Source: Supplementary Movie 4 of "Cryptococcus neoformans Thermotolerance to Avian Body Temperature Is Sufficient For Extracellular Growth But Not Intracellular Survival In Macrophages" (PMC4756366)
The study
The authors grow primary macrophages, derived from chicken blood monocytes, let them take up the fungal pathogen Cryptococcus neoformans (strain H99GFP, a yeast), and follow both by time-lapse microscopy. They compare typical bird body temperature (42 °C) with lower temperatures, asking how host cell and fungus fare together.

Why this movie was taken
It is one of the examples filmed at 37 °C, below the birds' normal temperature, to follow an infected avian macrophage over time. Yeast were added at 10 per macrophage for 2 h, then the cells were washed at least five times before imaging. Single panel, phase contrast only (20× objective); the strain carries GFP but no fluorescence is shown. Frames are 2 min apart, 43 frames, so a little under an hour and a half. The time since uptake is not stated and there is no clock or scale bar in the frames shown; cryptococcal cells are normally 3–5 µm across.

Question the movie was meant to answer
What happens over time to the macrophage and to the yeast cells associated with it at 37 °C, and what condition is the macrophage in throughout?

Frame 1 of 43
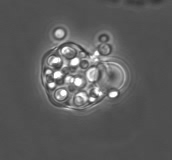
This is an infected chicken macrophage, a phagocyte that engulfs yeast into membrane-bound phagosomes, which normally mature by acidifying and fusing with lysosomes. *Cryptococcus neoformans* often survives this: in other macrophages it buds inside the phagosome, and may then lyse the host or leave by vomocytosis, a non-lytic expulsion that spares the host. Filming at 37 °C, cooler than the bird's body, asks how this contest runs when heat restrains the fungus less.

The macrophage is already heavily loaded. Round, sharply walled bodies fill most of its interior, many probably yeasts in phagosomes, though phase contrast cannot separate every yeast from a vacuole or refractile inclusion. The cell is compact, with no obvious ruffles or spread lamella. On one flank it carries a large, smooth, clear compartment with a double outline, over twice as wide as a yeast. A fluid-filled vacuole wrapped in thin cytoplasm fits best, because similar clear vacuoles sit among the yeasts in unlysed macrophages in this study's other 37 °C films. A membrane bleb could look alike in one frame, so stress is not excluded.

Several yeast-like cells lie outside, close to or touching the surface. One pair, a smaller cell against a larger one, looks like a mother with a bud. Whether they escaped, were never engulfed or survived washing is unknown.

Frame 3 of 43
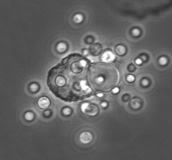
The macrophage has released most of its fungal cargo in one abrupt event. It changed little over the first two minutes, apart from some internal rearrangement and a small body appearing at its edge. Within the next two, most of the packed interior bodies vanished, about twenty new yeast-like cells lay scattered around it and the cell body shrank. This supports many of those bodies having been yeasts. In mouse macrophages, expulsion occurs by fusion of the phagosome with the plasma membrane, and actin polymerisation does not drive it; blocking polymerisation makes expulsion more frequent (PMC2920849). The same fusion probably happened here, but what pushed so many yeasts out is not shown.

Vomocytosis fits best so far: the remaining macrophage is compact, dark in phase and still bounded, whereas a lysed cell usually becomes a pale ghost. Its granular, ragged margin leaves rupture or later death possible. The clear compartment persists through the release, now with a bright body in or over it, and a few yeast-like bodies appear retained. Small-large pairs among the released cells suggest budding, though chance contact is possible.

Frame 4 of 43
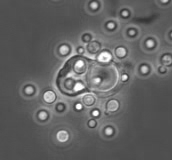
The macrophage is reorganising after the expulsion rather than falling apart. Within two minutes its granular, ragged margin has become a smooth, continuous, phase-dark contour, and the body has tightened around a few remaining round inclusions. An intact membrane over a contracting actomyosin cortex would produce this, which favours vomocytosis over rupture, although early dying cells can also round up smoothly. One fewer yeast-like body is distinct inside, but late release cannot be told from a shift in focus.

The clear compartment keeps its size and boundary. A faint second edge lies outside it on one side, as expected for a vacuole covered by thin cytoplasm, although a thin lamella may also be spreading beneath it.

The freed yeasts are being carried further, some by more than a yeast's width in two minutes, probably by fluid motion. Others now lying at a distance on the compartment side may have come from elsewhere. One large yeast beside the compartment shows a tiny dark tip on its edge, perhaps a new bud. None is visibly being recaptured.

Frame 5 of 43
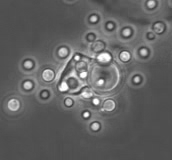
The macrophage is actively reshaping, which strengthens the case that it survived the expulsion. Its smooth, rounded contour has become angular within two minutes, with a taut, nearly straight edge between two corners. A contractile cortex pulling between adhesion sites would do this, and a ruptured ghost could not, so the rounding now looks less like the start of death. However, refractile bodies sit in both corners, so cargo pushing outward may help shape them, and contraction alone does not prove long-term health.

Two round, yeast-sized bodies remain inside among brighter inclusions that have shifted, so expulsion was probably incomplete. The clear compartment stays intact, and the faint edge outside it is more complete. This supports a large vacuole enclosed by thin cytoplasm, although a phase halo could contribute.

Free yeasts beyond the corner side have shifted together, as fluid flow would carry them, while several beside the host barely moved and may be adherent. No uptake is visible.

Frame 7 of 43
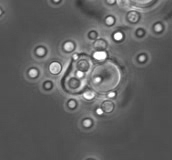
The macrophage keeps remodelling its cortex, and its residual fungal load may still be falling. The angular corners have relaxed into a smooth, phase-dark outline that now curves closely around the two retained yeast-sized bodies. The bright body in one corner disappears from inside by the first of these two frames, just as a single yeast-like body touches the outer surface there. That could be late expulsion, but a free yeast already lay nearby, so chance contact plus a focus shift is equally possible. The small body in the other corner now protrudes past the contour. Losing the corners as cargo moved supports it having helped shape them.

The clear compartment is stable, arguing against rapid swelling toward lysis. Beyond it, faint patchy edges come and go, possibly thin lamella.

One small-large yeast pair away from the host has come apart, weakening budding for that pair, although a finished daughter could also detach. A second large, clear-bodied structure, probably another macrophage, is entering nearby.

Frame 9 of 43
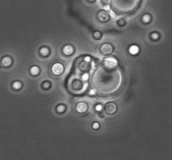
The macrophage still moves and holds cargo, so it remains alive or at least mechanically intact. Its cortex now fits snugly around the two retained yeast-sized bodies, pinching between them. The small refractile body that protruded at one corner was not expelled: it has travelled inside the contour past the nearer yeast. Another has shifted from over the clear compartment to its edge, suggesting it lay in overlying cytoplasm or free in the vacuole. The compartment has not swelled, and its fine outer rim persists, favouring a vacuole.

A bright body at the lower margin has separated as a distinct yeast-like cell, and two smaller ones have moved outward. This could be late release or simply detachment of surface-bound cells. On the opposite side, a yeast-sized body now overlaps the vacuole's rim beside a short pointed extension of the host, perhaps early uptake, though overlap in depth would look alike.

The neighbouring structure now shows its own large clear compartment and a broad edge reaching a yeast, supporting a second vacuolated macrophage.

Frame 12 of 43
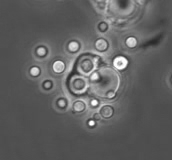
The macrophage is still moving its contents around while keeping its remaining fungal load. Both yeast-sized bodies stay inside, each now bordered by a clearer bright rim, which could be phagosome space, capsule or a focus effect. The refractile inclusion between them shifts over the clear compartment, and another apparently slides along that compartment's lower margin. Such different paths suggest cytoplasmic transport over or around a vacuole, although bodies floating inside it would look similar. The compartment neither swells nor bursts.

My suggestion of early uptake beside the vacuole now looks wrong: that bright yeast-sized body moved outward stepwise and ends round, just outside the rim. It could be a late release, or a surface-bound yeast rolling off.

Below the host, a small-large yeast pair has stayed together. The small partner was only a dark tip sixteen minutes ago and is now a distinct round body about half as wide as its mother, so this released or nearby yeast is probably budding. The neighbouring macrophage withdraws its dark, ruffle-like edge from one side as another appears opposite, probably live actin-driven protrusion.

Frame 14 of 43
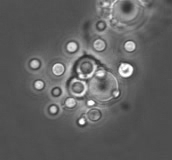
The macrophage keeps hauling its contents about while redistributing its cytoplasm, and no yeast visibly leaves. Phase-dark cytoplasm thins along the outer side of the lower retained yeast and the cleft between the two yeasts deepens, while a small spike appears above the upper one. This suggests uneven cortical contraction, perhaps leaving the lower yeast close to the surface.

A small refractile body passes over the upper yeast's rim, and one lies below that yeast two minutes later. If it is the same body moving inside the rim, the yeast sits in a spacious, fluid-filled phagosome, since a capsule would block it; transit through overlying cytoplasm would look alike. Another inclusion rides along the clear compartment's edge, briefly between its two boundaries, favouring cytoplasm wrapped around a vacuole over particles floating within.

The compartment stays intact. Outside, yeasts drift in different directions, and the suspected bud is momentarily indistinct, so its attachment remains unproven.

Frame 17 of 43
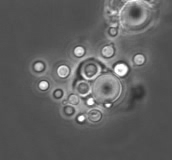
The macrophage keeps both internal yeasts and throws out a ruffle. By the end a broad, dark, ruffle-like edge stands well beyond the clear compartment, about one compartment width from its centre. That is probably the live margin of a wide, thin lamella, although the neighbouring macrophage's edge passed nearby shortly before.

The phase-dark cytoplasm has nearly disappeared outside the lower yeast, and that yeast's bright rim has narrowed. Its phagosome may be tightening, although a focus change could also narrow the rim. The upper yeast's rim has become pear-shaped, with a small refractile body at its lower pole: a trapped particle, overlying cytoplasm or a bud. One inclusion travels around the compartment's outer margin to its lower edge, briefly appearing outside the rim. The compartment has not swelled, so lysis does not look imminent.

The brightest external yeast has come up against the host, without visible engulfment. Outside, the fungus is starting to bud: a yeast above the host, smooth when this interval began, gains a dark tip that becomes a tiny attached body, and a tiny body beside another yeast below the host becomes more distinct.

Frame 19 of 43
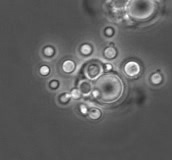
The macrophage keeps its two large yeasts and keeps ruffling. The dark edge outside the clear compartment persists and shifts a little round the margin, so living actin dynamics are likely. Meanwhile a small refractile inclusion goes from the compartment's lower edge to overlie its far side within two minutes, then is gone from there as a bright body appears beside the upper yeast. This may be one inclusion carried through thin cytoplasm, or a different, previously faint body coming into focus. Such long jumps also fit a particle diffusing inside a fluid vacuole. The compartment stays intact, without swelling toward lysis.

The refractile spot at the upper yeast's lower pole is no longer distinct, which argues against a bud there. The brightest external yeast, previously touching the host, moves away, so that contact did not lead to uptake. Tiny bodies stay with the two budding yeasts, one pair having turned, and a third yeast beyond the compartment, smooth at first, gains its own dark tip, probably another new bud. The neighbouring macrophage moves off, leaving behind the yeast beside it, probably by active migration.

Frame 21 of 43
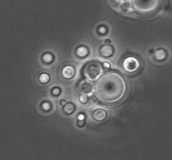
The macrophage may be losing a little more of its cargo while its ruffle moves round its margin. The dark edge outside the clear compartment appears below it within two minutes, then fades, as a ruffle travelling along a wide lamella would.

A bright inclusion first moves from the compartment's margin against the lower yeast. Two minutes later it is gone, and a small, round, yeast-like body lies just below that yeast, with a bright bar between them. The nearby free cells can still be accounted for, so this body probably came from within or beneath the host. It might be the inclusion itself, a small yeast being released late or one coming into focus. The lower yeast's bright rim and dark cytoplasmic border are fading, consistent with a thinning cover but not proof of rupture. The upper yeast stays enclosed and the compartment does not swell, so lysis still looks unlikely.

Among the free yeasts, one that had been against the host moves off with its tiny companion, and another pair turns about a quarter circle while travelling. Moving together supports attached buds. The bud above the host is now a distinct round body about a third as wide as its mother. No uptake is visible.

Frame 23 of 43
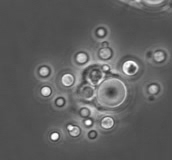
The macrophage is now clearly separated from the small yeast-like body that had appeared below its lower internal yeast. It stays pressed there for two minutes, then sits about one cell-width away, and the bright bar between them is gone. Late release of a small yeast still fits, but it was already outside or at the edge when first seen, so detachment from the surface or underside is equally possible.

The lower yeast is probably still enclosed. Its bright rim has sharpened and dark cytoplasm borders it again below, so the fading I read as a thinning cover was probably a focus or position change. The upper yeast is also retained and the clear compartment keeps its size, which argues against lysis. A dark, curved edge appears below the compartment midway, following its outline at a distance, then fades: probably the ruffle, now further round the lamella.

Outside, one close bright-dim pair turns, then apparently comes apart, weakening budding there, though a daughter could have detached. The bud above the host keeps its place on its mother and is enlarging. Free yeasts drift at different rates, as fluid motion would carry them.

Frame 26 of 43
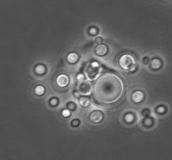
The macrophage keeps ruffling its edge, now on the opposite side, which would need a living actin cortex. Dark, ruffle-like streaks arise on its outer side beyond the upper yeast. Two minutes later one has faded, another persists near the budded pair, and a faint broad edge reaches toward the brightest yeast. A thin lamella now probably lies beneath some of the "free" yeasts, though its link to the host is not clear.

A large-small yeast pair nearby, probably mother and bud, moves against the lower internal yeast and stays there for two minutes, while a bright body settles between the two retained yeasts. This could be recapture or simple adhesion; the bright body could also have come from inside. Engulfment is not shown. The lower yeast's rim is now nearly complete, but its outer dark border is thin, so its enclosure remains uncertain. The clear compartment does not swell.

The bud above the host is now about half as wide as its mother. A new group of yeasts drifts in beyond the compartment, moving about two yeast-widths in two minutes, so not every nearby yeast came from this host.

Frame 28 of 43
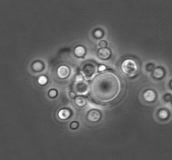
The macrophage is extending or ruffling its thin margin while continuing to shift its cargo. The dark streak near the budded-looking pair fades, while another strengthens into a broad arc beyond the brightest nearby yeast. A ruffle forming along a wide lamella would do this, needing living actin dynamics; this strengthens the idea that several "free" yeasts lie over or against the host's flat edge.

The bright inclusion over the upper yeast moves to the cleft beside the clear compartment within two minutes, then stays there. The body between the retained yeasts briefly looks double, then blurs, so it could be two inclusions or one changing focus. The upper contour smooths, and both yeasts remain. The compartment does not swell, again arguing against lysis.

The large-small pair stays against the lower yeast, with a faint edge now curving around its smaller member: perhaps host membrane, but not proof of uptake. Nearby, a bright-dim pair merges into one outline, probably by turning until one cell overlies the other. Beyond the compartment, a yeast group drifts away.

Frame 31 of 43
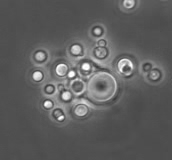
The macrophage seems to be losing more cargo, or at least its hold on it, as its cytoplasm redraws around the lower yeast. For four minutes a dark border encloses that yeast's outer side and the bright body above it. In the last two, the border disappears and the body lies clear of the yeast, round and dark-edged like a free cell. Late release fits, but detachment from the surface would look similar. The lower yeast stays put, now ringed evenly by brightness, so it may be covered only thinly or exposed.

The other bright inclusion moves from the cleft over the upper yeast, probably through overlying cytoplasm. The clear compartment does not swell, and a dark streak grows on its outer margin as the distant ruffle fades, consistent with continuing cortical activity.

The large-small pair moves off the lower yeast together, so my suggested recapture did not happen. Nearby, a dim yeast separates from its bright partner and then overlaps a smaller one, favouring chance contact over budding there.

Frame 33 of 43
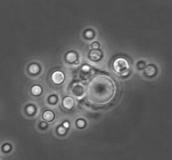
The macrophage redraws granular cytoplasm around its two retained yeasts, so both are probably still enclosed. The lower yeast's even bright ring breaks up, and within four minutes a dark, irregular border partly returns along its outer side. My suggestion that this yeast was becoming exposed is therefore weaker. The margin is now ragged again, which could mean cortical ruffling or early deterioration; an intact, moving cell still fits better. The upper yeast's outline blurs as the bright inclusion slides to its outer edge.

Around the clear compartment, a patchy band of dark cytoplasm becomes plainer between the inner rim and the outer edge, supporting a vacuole wrapped in thin cytoplasm. Its size is stable, so it is not swelling toward lysis. A dark patch outside it appears and fades, probably a brief ruffle.

The freed bright body has left the host's edge, and the free yeasts have reshuffled too much to trace it. The yeasts outside are growing: the small partner above the host is now about 0.6 of its mother's diameter, up from about a third half an hour ago, while the mother has not enlarged. Another yeast nearby carries a younger, smaller bud. No uptake is visible.

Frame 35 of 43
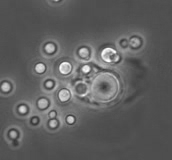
The macrophage throws out a broad, thin protrusion beyond its clear compartment, the widest since the expulsion and further evidence of living actin. The earlier dark patch is gone within two minutes; in the next two, a fan-like margin with dark, ruffle-like edges appears well outside the outer rim. A ruptured cell could not readily do this, so the ragged margin in my last note probably reflected remodelling rather than deterioration. The compartment keeps its size.

The bright inclusion moves inward and rounds up as the upper yeast's outline disappears around it. It may be a small yeast moving inside a spacious phagosome, so I may have mistaken that phagosome for a large yeast; a focus shift over a real yeast is also possible. The lower body, dark-centred and bright-rimmed, could be a yeast in a phagosome or a vacuole: in the study's GFP films, fluorescent yeasts and non-fluorescent round bodies lie side by side in the same macrophage.

Outside, the mother with the well-grown bud drifts away from above the host, still joined and together with a single yeast, while a dim small cell below separates from its neighbour, weakening budding there. No uptake or release is visible.

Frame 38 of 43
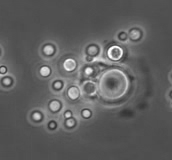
The macrophage now appears to be crawling, following the protrusion it threw out. Its lamella persists: the dark, ruffle-like leading edge first breaks into patches, broadens into a fan, then smooths into a wide arc. Meanwhile, the cell body and clear compartment advance the same way by nearly a yeast's width in six minutes. Actin pushing the front, with adhesion and myosin pulling the rest, would do this. Many trailing yeasts move that way too, some further than the host, so fluid drift may contribute; one distant yeast barely moves, which argues against a stage shift.

Both internal bodies travel with the host, and no release or uptake is visible. A dark cytoplasmic crescent beside the compartment becomes plainer, supporting an enclosed vacuole; its size is stable, with no sign of lysis.

The brightest yeast's smaller partner moves to lie over or under it, as a turning pair would. Another small body swings around its yeast; it was a bare tip about twenty minutes ago and has clearly enlarged, so it is a growing bud. Unattached groups pass through much faster than the host's neighbours move, so those neighbours may be held on its lamella.

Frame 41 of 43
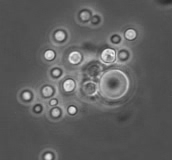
The macrophage has paused its advance. Its broad lamella collapses from a wide arc to one dark ruffle further round the margin within two minutes, then fades, while the clear compartment stays almost put and unswollen. A faint dark patch appears on the opposite side, possibly a new ruffle. A living cell losing polarity fits better than lysis. The neighbouring yeasts turn together around the nearly stationary host, by roughly 15° in six minutes; swirling fluid or a moving lamella beneath them could do this.

The bright inclusion vanishes from the upper body within the first two minutes, leaving dark, granular cytoplasm without a clear yeast outline. My reading of a large retained yeast there now looks wrong. A small body appears beside the brightest yeast at that moment, but this is most simply the partner that had been hidden over or under it, which later shows again on its other side. Late release is therefore poorly supported.

Above the host, a mother and grown bud turn and lift away still joined. Beyond the compartment another bud, which has grown for about forty minutes, parts from its mother by a visible gap, probably a daughter separating. No uptake is visible.

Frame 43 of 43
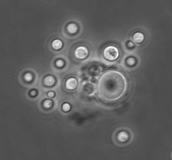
The macrophage is ruffling again, further round its margin from the collapsed lamella, so its pause was probably a change of polarity. Within two minutes the faint patch on the far side becomes a thin dark edge, and a long, dark, ruffle-like margin appears below the cell. By the end the far edge is gone, and the lower one has condensed into a thick fold with a smaller patch beside the clear compartment. This supports live actin remodelling, though the cell body has barely moved.

The lower internal body's bright rim breaks up in the last two minutes, and small dark granules appear between it and the upper body. These may be remodelled vacuoles or granular cytoplasm; I can no longer confirm any retained yeast.

Outside, yeasts circle the host together, the outer ones farthest, as a swirling fluid or a turning sheet beneath them would carry them. The separated mother and daughter close part of their gap, so they stay near each other.

The movie ends with an unlysed, active macrophage, its clear compartment unswollen, nearly an hour and a half after filming began. Expulsion without lysis, vomocytosis, remains the best explanation of the early release. No recapture was seen, and the yeasts outside were budding and growing.

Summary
Macrophages trap yeasts in phagosomes, but *Cryptococcus* can survive there and, as other work shows, leave by lysis or by non-lytic vomocytosis. This chicken macrophage began packed with yeast-sized bodies. Between 2 and 4 minutes most of these vanished and about twenty new yeasts lay around it, probably expelled as phagosomes fused with the plasma membrane. The much smaller host regained a smooth contour by 6 minutes and pulled angular by 8, as an intact contractile cortex would. It shuffled inclusions around two internal bodies, with possible single late releases, and from about 32 minutes sent ruffles round a wide, thin margin. At 68 minutes it extended a broad lamella, advanced by 74, withdrew the lamella by 80, and ruffled further round its margin by 84. Its large clear compartment, probably a vacuole wrapped in thin cytoplasm, was there from the start and never swelled or burst. Outside, several yeasts budded, and their buds grew. Many yeasts stayed beside the host, while other groups swept past. No recapture was seen.

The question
The movie answers this for one cell. The macrophage lost most of its yeasts in one event (frames 2–3) and did not lyse during the remaining 80 minutes. Remodelling in frames 4–5, ruffles in frames 17–28 and protrusion in frames 35–43 show a mechanically active, almost certainly living cell. Vomocytosis therefore fits best. The yeasts outside remained alive: at least four grew buds. The host started compact and vacuolated, so it may have been stressed, and its later fate is unknown. Two-minute sampling misses the release mechanism, and phase contrast cannot prove which bodies were intracellular. Retained yeasts seemed likely until about frame 33, but none can be confirmed at the end. One cell cannot show an effect of temperature.

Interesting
First, many yeasts left within one two-minute interval. They may have shared one large phagosome, or many phagosomes may have fused in concert. I am confident of the abrupt loss, but not of the mechanism. In mouse macrophages the phagosome fuses with the plasma membrane, and actin polymerisation hinders rather than drives expulsion (PMC2920849). Faster imaging with a phagosome-membrane marker and a membrane-impermeant dye would separate the alternatives and exclude rupture.

Second, the large clear compartment was present before the release and persisted through it. In mouse macrophages, vacuoles of up to about 15 µm were reported to form after mass extrusion (PMC1988836). Here the vacuole came first, and a neighbour and the infected macrophages in the study's other 37 °C films also have one. It could be a macropinosome or swollen lysosome. Fluid-phase dextran, a lysosomal dye and uninfected controls would test this.

Third, the yeasts outside grow. One above the host was smooth at 24 minutes, showed a tip by 30, and by 64 carried a bud about 0.6 of its own diameter, while the mother did not enlarge. Another bud emerged at about 34 minutes and parted from its mother near 76–78. My confidence is high, because several buds enlarge in order on recognisable mothers. GFP tracking in z-stacks with wall staining would give growth rates, and could show whether yeasts inside bud at the same pace.

